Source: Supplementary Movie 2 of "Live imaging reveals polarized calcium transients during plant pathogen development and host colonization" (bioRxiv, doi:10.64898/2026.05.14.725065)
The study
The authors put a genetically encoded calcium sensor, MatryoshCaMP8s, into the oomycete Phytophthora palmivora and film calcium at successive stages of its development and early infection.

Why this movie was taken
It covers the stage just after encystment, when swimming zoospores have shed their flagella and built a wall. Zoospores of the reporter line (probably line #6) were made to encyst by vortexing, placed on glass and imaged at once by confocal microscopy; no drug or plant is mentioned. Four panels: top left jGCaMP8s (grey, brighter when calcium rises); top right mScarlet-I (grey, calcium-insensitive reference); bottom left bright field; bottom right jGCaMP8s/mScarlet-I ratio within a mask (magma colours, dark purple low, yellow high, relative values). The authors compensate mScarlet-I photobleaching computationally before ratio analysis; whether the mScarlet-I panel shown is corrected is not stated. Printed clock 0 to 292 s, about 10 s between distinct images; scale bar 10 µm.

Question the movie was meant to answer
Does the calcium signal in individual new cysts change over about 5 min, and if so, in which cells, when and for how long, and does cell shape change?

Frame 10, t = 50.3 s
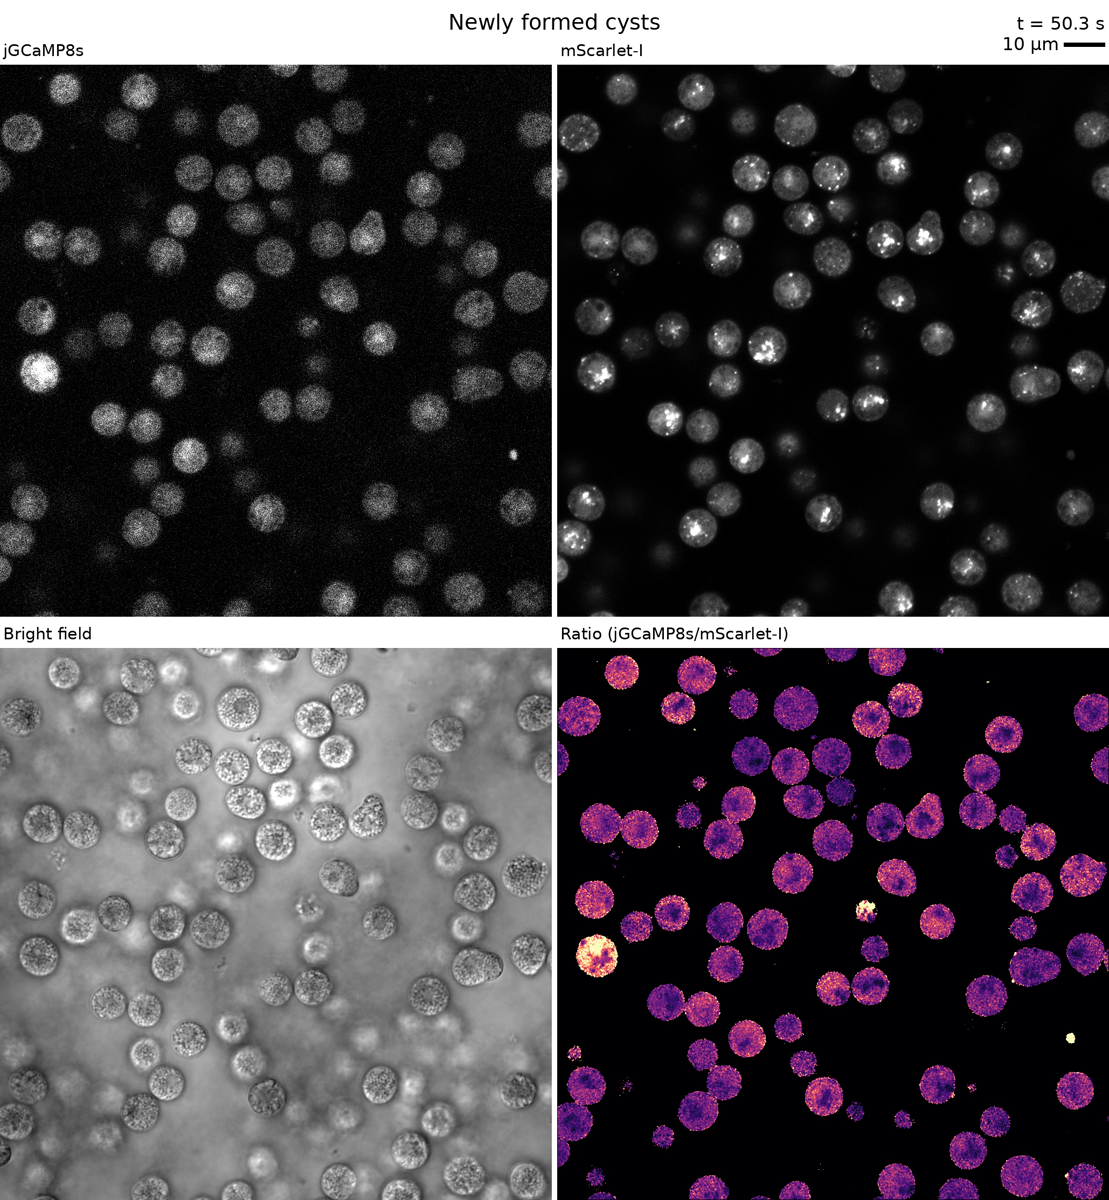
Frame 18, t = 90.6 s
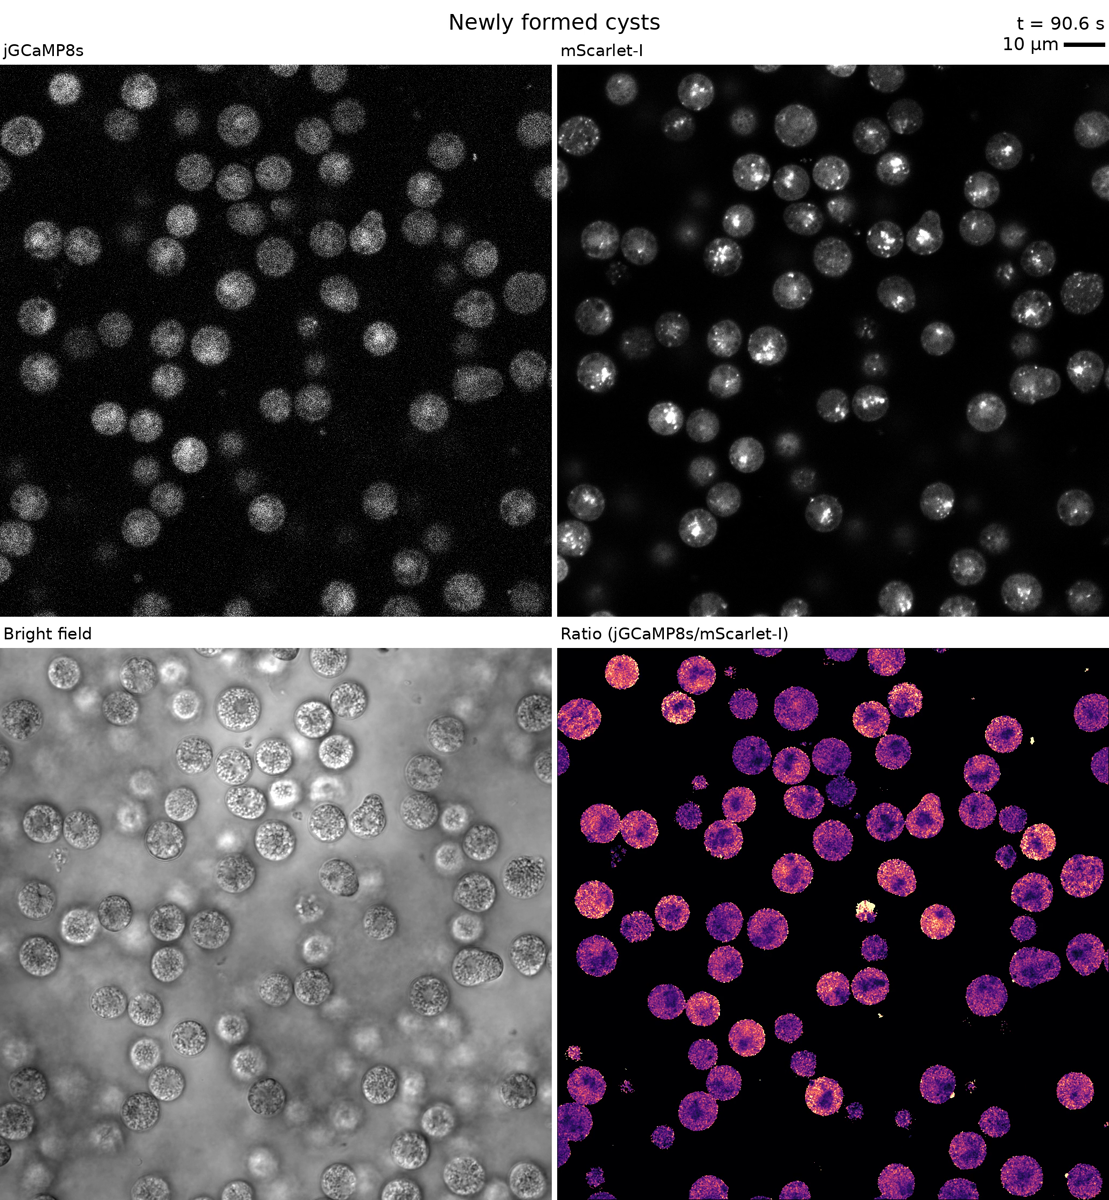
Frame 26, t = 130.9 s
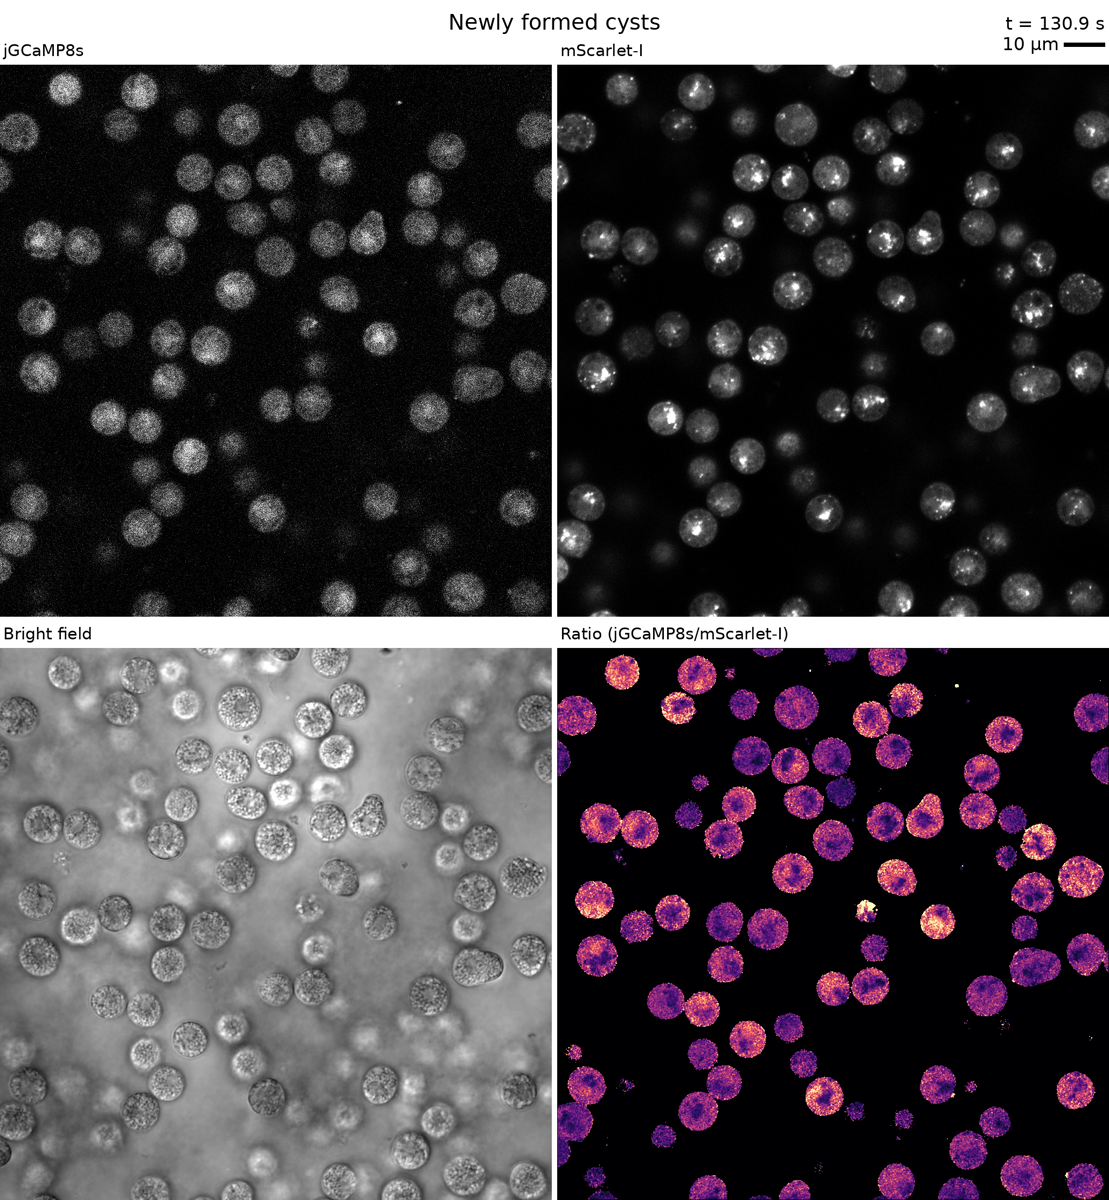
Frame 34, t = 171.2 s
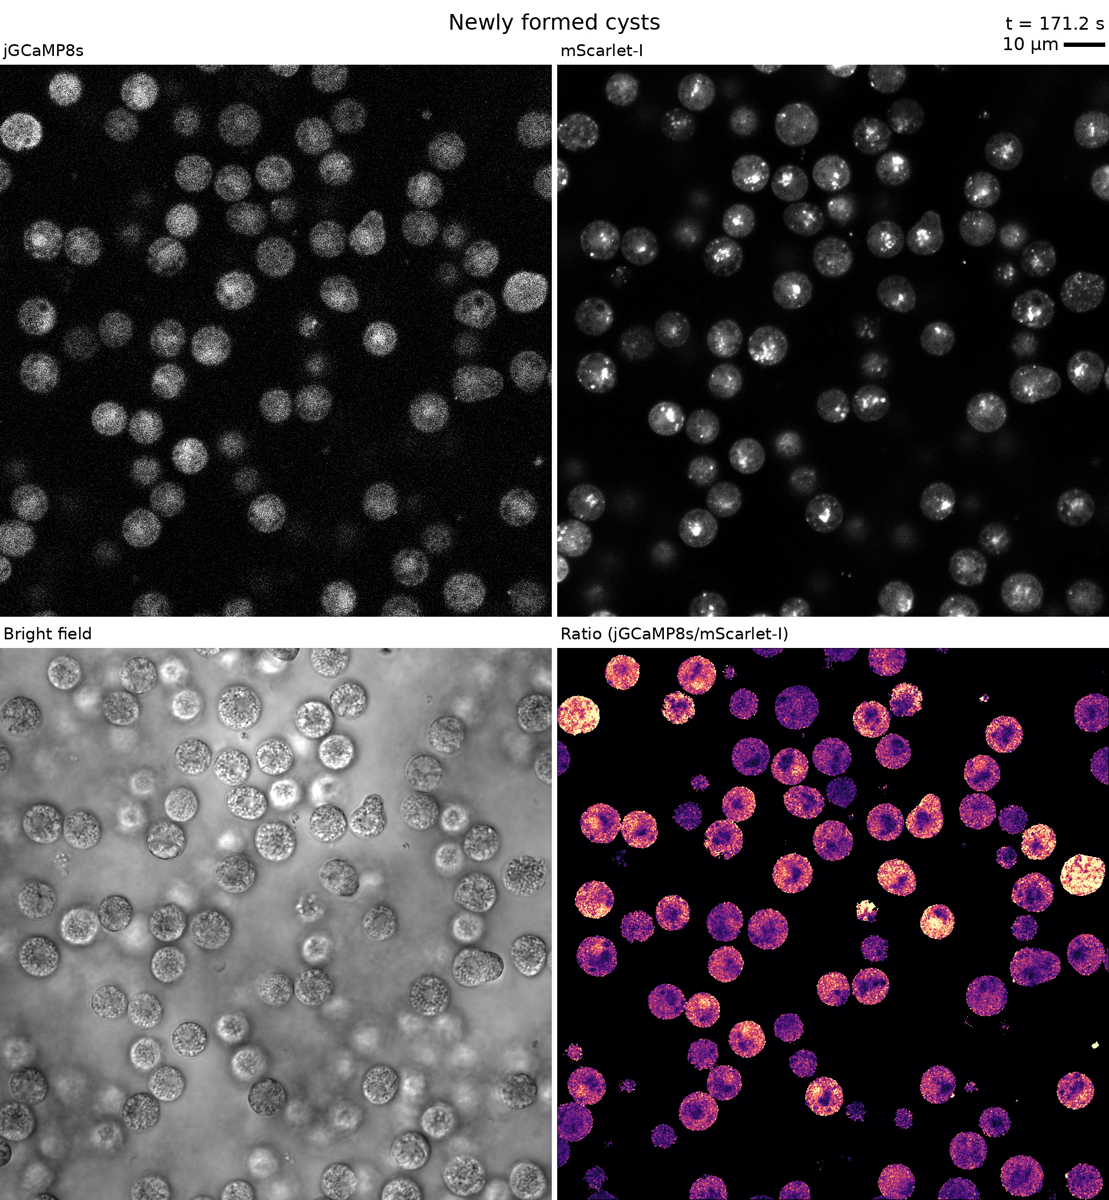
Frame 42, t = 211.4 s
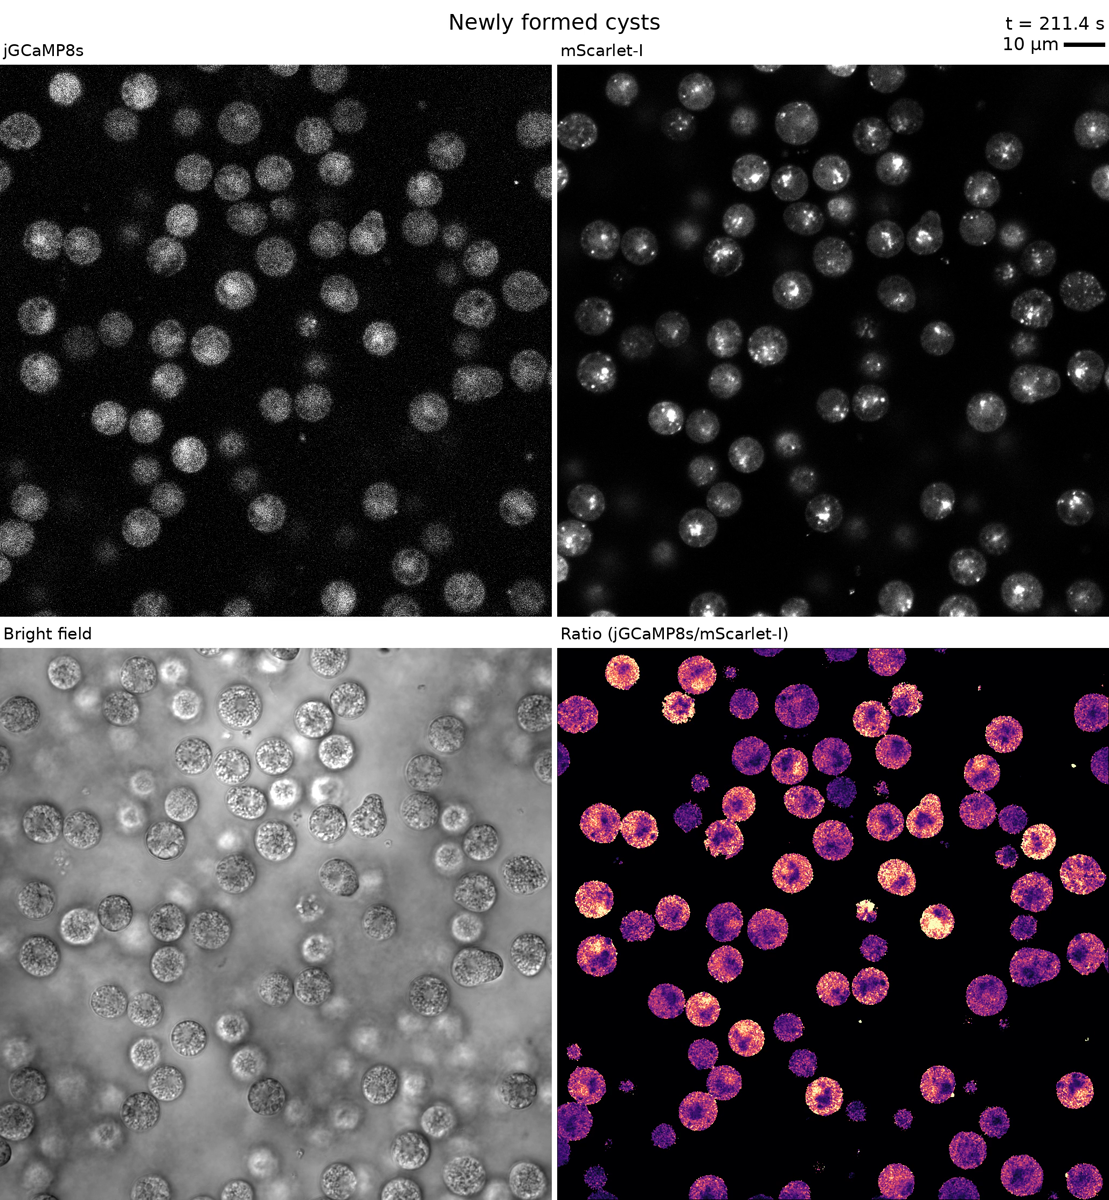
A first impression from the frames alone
Spontaneous calcium transients occur in a small minority of new cysts, each with its own timing and duration. Seen: the left-edge cyst fires at 50 and 141 s, with its stronger episodes under about 20 s. The large top cyst stays high at 151–161 s. The upper left-edge cyst fires at 171 s and a dim cyst at 282 s. jGCaMP8s rises without a matching mScarlet-I rise, and quiet cysts lie between the active ones. Inference: a uniform trigger (vortexing) leaves cells in different excitability states, perhaps because encystment is not synchronous. Outlines of the left-edge and top cysts hold, so firing does not require a shape change.

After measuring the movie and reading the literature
A few new Phytophthora cysts flash calcium individually
In one field of newly walled-off pathogen spores, 4 of 50 in-focus cells flashed calcium at their own times while most stayed quiet, and the cell that flashed most often was also moving and changing shape.

New Phytophthora palmivora cysts are mostly quiet, but in this field 4 of 50 in-focus cells flash calcium at their own times, and a fifth, out-of-focus cell does so once. No calcium-insensitive or pH control and no faster imaging was available, so calcium is the best reading, not a proven one.

Every event the first reader listed is in the pixels. The left-edge cyst rises by about 150% at 50 s and 140% at 141 s; the large top cyst more than doubles at 151-161 s; the upper left-edge cyst nearly doubles at 171 s. mScarlet-I stays within a few percent. The dim cyst at 282 s is a real out-of-focus cell. Quiet cysts vary by about 1.6%, though three show small rises of roughly 8-18% that may be weak events.

Most of this is in the paper. It reports bursts in 2 of 45 cysts, with their durations and no shape change, and Fig. 5 plots the top and left-edge cysts. Similar asynchronous spiking is known in fungal spores and yeast.

What the passages read leave out is the right-edge cell. It rises at least four times by 28-56% while its mScarlet-I varies by 2%, also with a mask redrawn at each frame. It moves, turns pointed and ranks first of 50 for internal change even after alignment. By eye its outline resembles the pointed immobile zoospores in Fig. 3b rather than the round cysts. It may not have finished encysting; no marker tests this.

That idea does not extend to firing cells in general. As a group they do not move more than quiet cells (p 0.34). The two cysts the paper features rank 33 and 37 of 50. A quiet cyst moves internally as much as the upper left-edge cell. Within the right-edge cell, calcium steps do not follow movement steps. The first reader's view that encystment is out of step is therefore possible for one or two cells and unsupported for the rest. Vortexing as a trigger is untested.

Two weaker leads remain. Firing cells are larger than most (p 0.003, post hoc, four cells), but six quiet cysts are as large as the smallest firing one. The top cyst falls below its pre-burst level whichever baseline is used, but only this one of four events does so robustly.

Limits: one field, four in-focus firing cells, one of them cut by the border, and no replicate cyst movie within reach.

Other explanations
1. MOTION OR FOCUS ARTEFACT in moving cell 36 (about 7%). Against: mScarlet-I residual SD 0.019, tracked mask agrees, no correlation of the size of calcium change with motion (rho 0.03) or of calcium with area (0.04).
2. CELL-AUTONOMOUS pH CHANGE (about 5-10%). Not excluded; it would have to more than double jGCaMP8s and spare mScarlet-I.
3. MOST CYSTS FIRE, missed at 10 s or in 5 min (about 25%). For: 48 and the 282 s cell peak in single frames; small rises in 18, 21, 33. Untested.
4. DAMAGED CELLS, from vortexing or laser (about 25% for at least one). For: firing cells are large (9.9-10.7 um diameter vs median 9.2; p 0.003, n = 4; p 0.012 without border cells, n = 3; post hoc). Against: they keep mScarlet-I and return toward baseline.
5. FUSED OR INCOMPLETELY CLEAVED large cells (about 20%). For: the same size difference. Against: six quiet cysts are as large as the smallest firing one.
6. DEBRIS: small bright particles cross the field but do not fill a cell.

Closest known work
NEAREST: the SOURCE PREPRINT (read through its PDF). Same movie, same cysts C1 and C2, same conclusion. Left as new: two more in-focus firing cells, one out-of-focus cell, and repeated firing in a moving, deforming cell (1 of 50).
- PMC7617832 (opened, passages): nearest in another organism. GCaMP in Aspergillus; 44 of 45 ungerminated spores respond with varied timing. Same kind of heterogeneity; differs in organism and in needing high-calcium stress.
- PMC10653887 (opened, passages): asynchronous GCaMP6 spiking in Candida yeast, about 0.026 spikes/cell/min after a switch to pH 7.5. Same kind; different organism, depends on external pH.
- PMC4820453 (opened, passages): oomycete calcium review; cites calcium efflux at P. palmivora encystment (Irving 1984, not opened); no single-cyst imaging in the passages read.
- PMC13075794 (opened, passages): cell-autonomous oscillations of a protein, not calcium, in Neurospora germlings.
- PMC3788004 (not opened; abstract): bulk calcium efflux from zoospores under a drug.

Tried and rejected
- Drift, duplicated frames, whole-field jumps: rejected as causes. Fixed-mask leakage: rejected by redrawn masks.
- MOVEMENT MARKS FIRING CELLS: not supported. Before alignment, cells 36 and 11 rank 1 and 2 of 50. After removing whole-cell shifts, 11 drops to rank 3 and quiet cyst 71 moves internally as much (0.132 vs 0.131). Firing vs quiet p 0.34; non-border p 0.83. The Fisher p of 0.005 (2 of 2 top movers fire, 2 of 48 others) was chosen after looking. Across all 50 cells rho is 0.30, p 0.034 (bright field) and 0.26, p 0.07 (mScarlet-I).
- GENERAL RESET AFTER A BURST: my first draft's suggestion, now narrowed. Cyst 8 drops below every quiet cyst with three baselines (0.71-0.77). Cyst 48 depends on the baseline (0.89-0.96 after the first burst, 0.94-1.07 after the second); cyst 11 stays in the quiet range (0.92-0.98). So 1 of 4 events is robust.
- Low mScarlet-I texture marks firing cells: p 0.054, and cyst 48 is in the 84th percentile.
- The segmented search missed the 282 s event; looking outside the mask found it.
- The rising jGCaMP8s baseline is not read as calcium: less energy transfer to bleached mScarlet-I could raise it (inference).

